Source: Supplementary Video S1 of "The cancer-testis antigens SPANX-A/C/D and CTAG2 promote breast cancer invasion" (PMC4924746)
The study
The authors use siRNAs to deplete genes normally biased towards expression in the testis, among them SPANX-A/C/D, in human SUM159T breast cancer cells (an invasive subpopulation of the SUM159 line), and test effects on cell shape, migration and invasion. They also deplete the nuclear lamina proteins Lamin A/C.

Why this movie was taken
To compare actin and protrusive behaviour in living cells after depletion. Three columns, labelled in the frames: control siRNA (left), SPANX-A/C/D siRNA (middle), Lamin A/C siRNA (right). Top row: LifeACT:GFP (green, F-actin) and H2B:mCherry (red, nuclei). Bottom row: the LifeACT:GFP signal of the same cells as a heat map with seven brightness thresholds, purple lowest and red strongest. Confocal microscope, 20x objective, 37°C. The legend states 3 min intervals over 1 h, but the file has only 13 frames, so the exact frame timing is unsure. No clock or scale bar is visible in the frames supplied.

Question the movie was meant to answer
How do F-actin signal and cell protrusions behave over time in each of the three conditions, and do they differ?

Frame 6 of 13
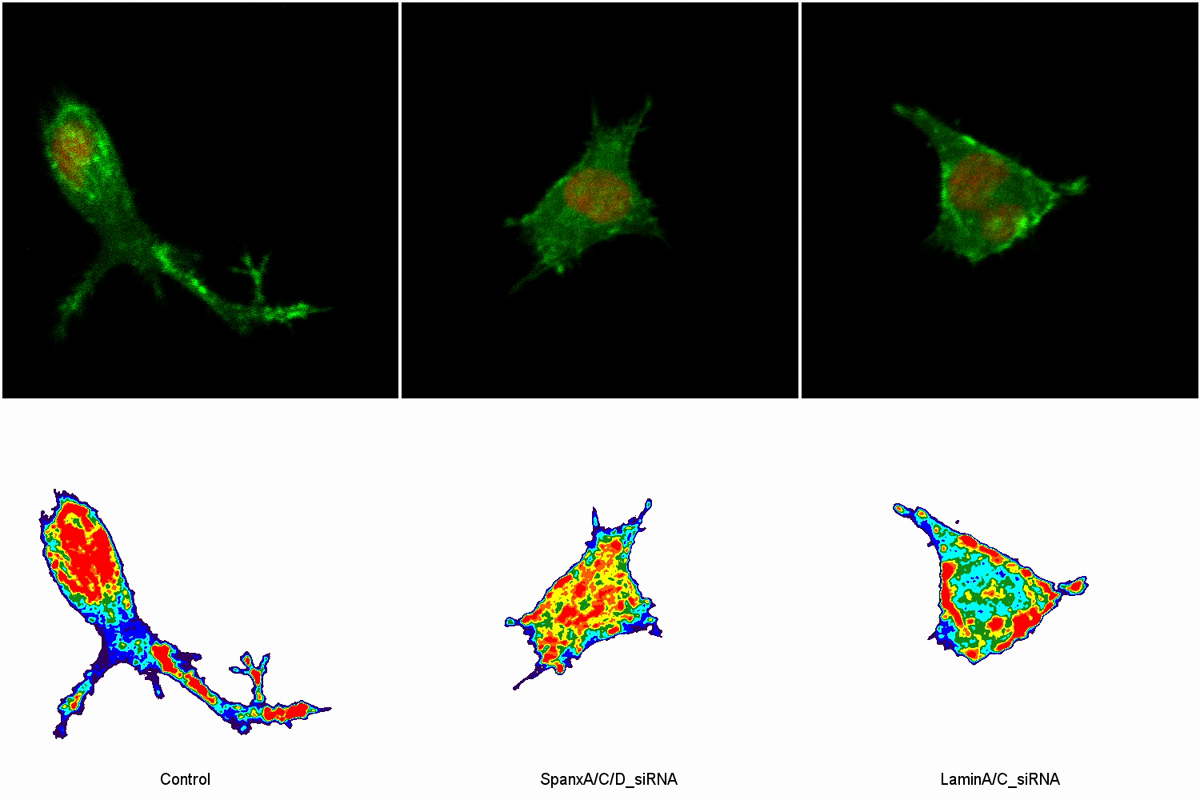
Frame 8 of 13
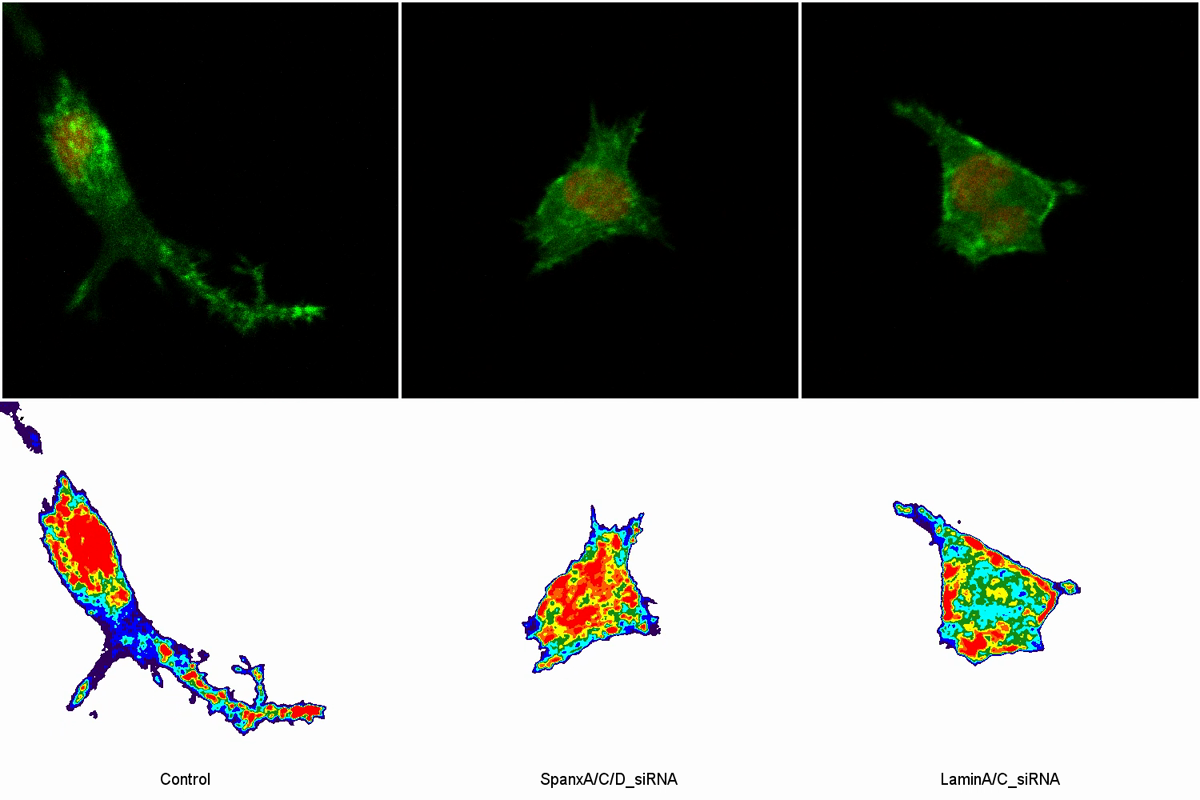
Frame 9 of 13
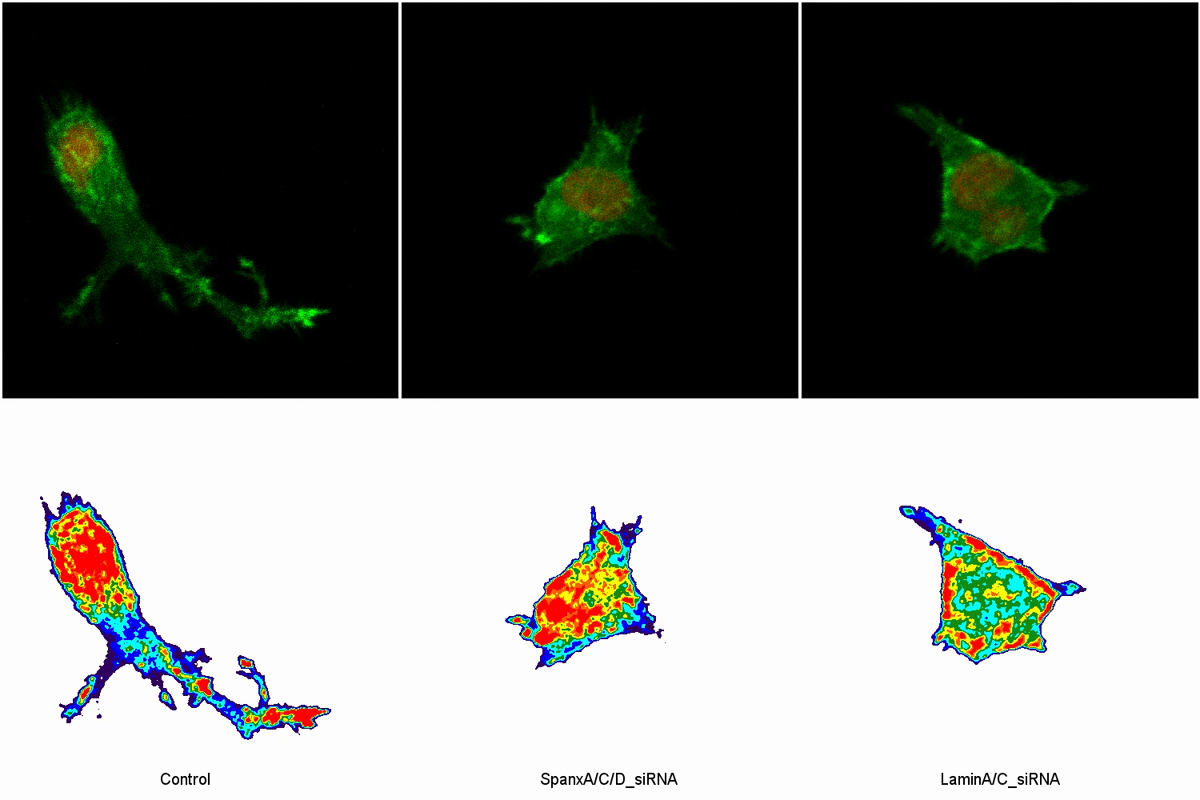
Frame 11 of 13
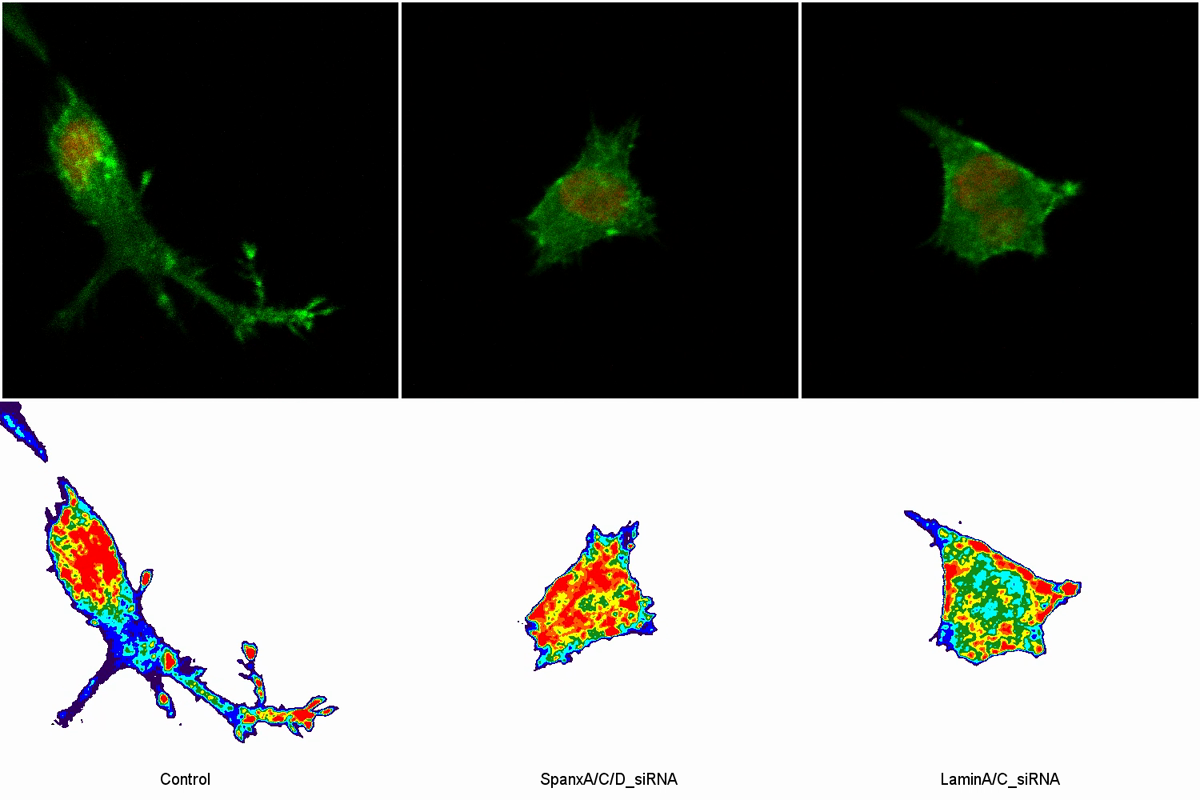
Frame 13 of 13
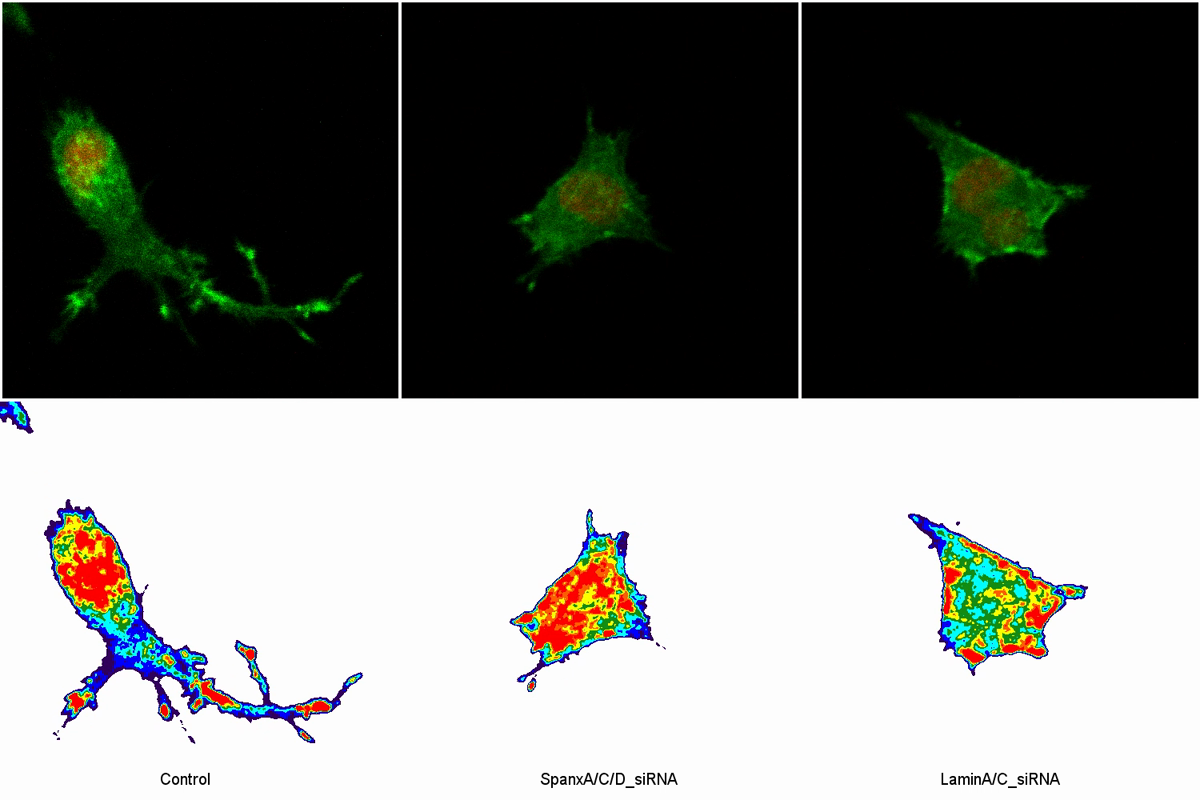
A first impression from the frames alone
F-actin streaks seem to travel outward along the long process, like actin waves, before the tip branches. The frames show a dense F-actin streak near the base of the long process at 6, further out at 7, broken into patches at 8, then a bright enlarged tip at 9 that splits into prongs at 10-11. A second streak seems to follow: a patch near the same base at 11, a longer streak at 12 and again slightly further out at 13. Established knowledge: in developing neurons, growth-cone-like actin waves travel along neurites and tip expansion can follow their arrival. Inference: this breast cancer cell may deliver actin machinery to a distant tip in packets. Separate patches switching on in turn would look the same at this frame rate, and base patches at 1, 3 and 4 had no clear travel.

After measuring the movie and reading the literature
One outward actin shift; no tip delivery seen
In the long arm of one breast cancer cell, one of two suspected outward-moving actin streaks really does change position, in one pair of frames, while the other was a patch that stayed put and neither is seen to reach the tip.

First, what cannot be tested: there is one long process in one cell, 13 frames 3 to 4.5 min apart, no volume marker and no second movie. Whether a patch travels, or separate patches switch on in turn, needs imaging every few seconds. Cause and mechanism are therefore untested.

I straightened the arm in each frame and followed the LifeACT signal along it. Of the two outward trips proposed, one shows a clear shift, in one pair of frames.

The first trip fails. At frame 6 there are already two patches, at the base and mid-shaft. At frame 7 the base patch is gone and the mid-shaft patch's centre has moved 1 px, its front about 2 um. The eye joins 'base off, middle on' into movement. Nothing is then seen crossing the outer shaft. The tip is already bright at frame 7, its area grows gradually, and the arm lengthens most at 5-6 and 11-13, while streaks are near the base. The prongs at 10-11 are real, but no arriving packet is seen before them.

The second trip is partly real. From frame 12 to 13 the streak's rear and front shift outward by 27 and 38 px, about 7 um for its centre, while the side-branch base holds its place. The profiles match at r 0.92 when shifted, and no other of 78 frame pairs does so well at such a shift. The speed, 1.6-2.4 um/min, is near that of neuronal actin waves. The step from 11 to 12 is weak. The paper's '57 min' control panel, absent from the movie, has a bright branch node and dim proximal shaft, as an onward wave would give; but that node was bright in frames 1 and 2 too.

Against waves in general, most other frame pairs match best near zero or inward, and the outward peak is lost without the two striking pairs. Patches recur near the base in 9 of 13 frames, which favours a flickering site, although stricter peak rules weaken this to chance. Weak waves could have been missed.

The paper reports fluctuating LifeACT and actin-rich, moving tips, not travel along the shaft (Figs 3-5; supplement). Base-to-tip waves are well known in neurons, with disputed effects on growth, and wave-like ruffles are known in elongated non-neuronal cells. I commit to intermittent local patches (about 55%), with a true wave in 11-13 at about 33% and tip delivery at about 4%.

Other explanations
1. Travelling growth-cone-like actin wave in 11-13: about 33%. For: 12-13 shape match r 0.92 at +30 px; 1.6-2.4 um/min against 2-3 um/min in neurons; side spikes near the streak; Fig 3B '57 min' control panel, not in the movie and looking later than 13, has a bright node and a dim proximal shaft. Against: one clear step only; 11-12 weak; node also bright in frames 1 and 2; time gap to that panel unknown; 0 of 2 events seen to complete.
2. Packets reaching the tip make it enlarge and branch, as first written: about 4%. Against: 0 of 2 arrivals seen; tip bright at 7; lengthening precedes any arrival; shaft signal did not predict growth (12 steps, low power).
3. Thickness or focus: about 8%. No volume marker. Mean and top-pixel signal change as well as the sum, but the shaft has side spikes at the streak, so a volume share is possible.
4. Drift or stretch: under 2%; branch base stays at 155-166.

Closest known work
NEAREST: PMC4805541 (opened, passages): neuronal actin waves, almost all base to tip, 2-3 um/min, 1-2 per hour, widen the shaft; growth spurt after arrival. Same: direction and speed of the one shift. Differs: neurons, many complete transits, volume marker.
PMC5741660 (opened, passages): same wave speed, but waves do not boost outgrowth and the tip retracts as one approaches. Differs: neurons.
PMC7374753 (opened, passages): ruffles resembling cyclic actin waves run along elongated cells on fibres at 6.58 um/min, several types including HeLa. So waves in elongated non-neuronal cells are already known. Differs: cell body on nanofibres, faster.
PMC10605924 (opened, passages): actin-rich long protrusions of cancer cells that extend and pull; no waves in the passages returned.
PMC5372798, PMC12457675, PMC13538037: abstracts only.
LEFT AS NEW: only a possible base-to-tip wave within an invasive breast cancer process; none came up in my searches, which does not prove absence.

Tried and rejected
Travel in 6-7: rejected, the outer patch was already there. Packet arrival causing tip branching: not supported. Drift, stretch, duplicated frames: rejected. My own recurrent-site claim was narrowed: only the base site passes, and not under every peak rule. The first correlation run used short overlaps with values above 1 and was replaced by Pearson and leave-out tests. One script printed nothing and was rerun. Not possible here: fast kymograph, volume marker, more cells.

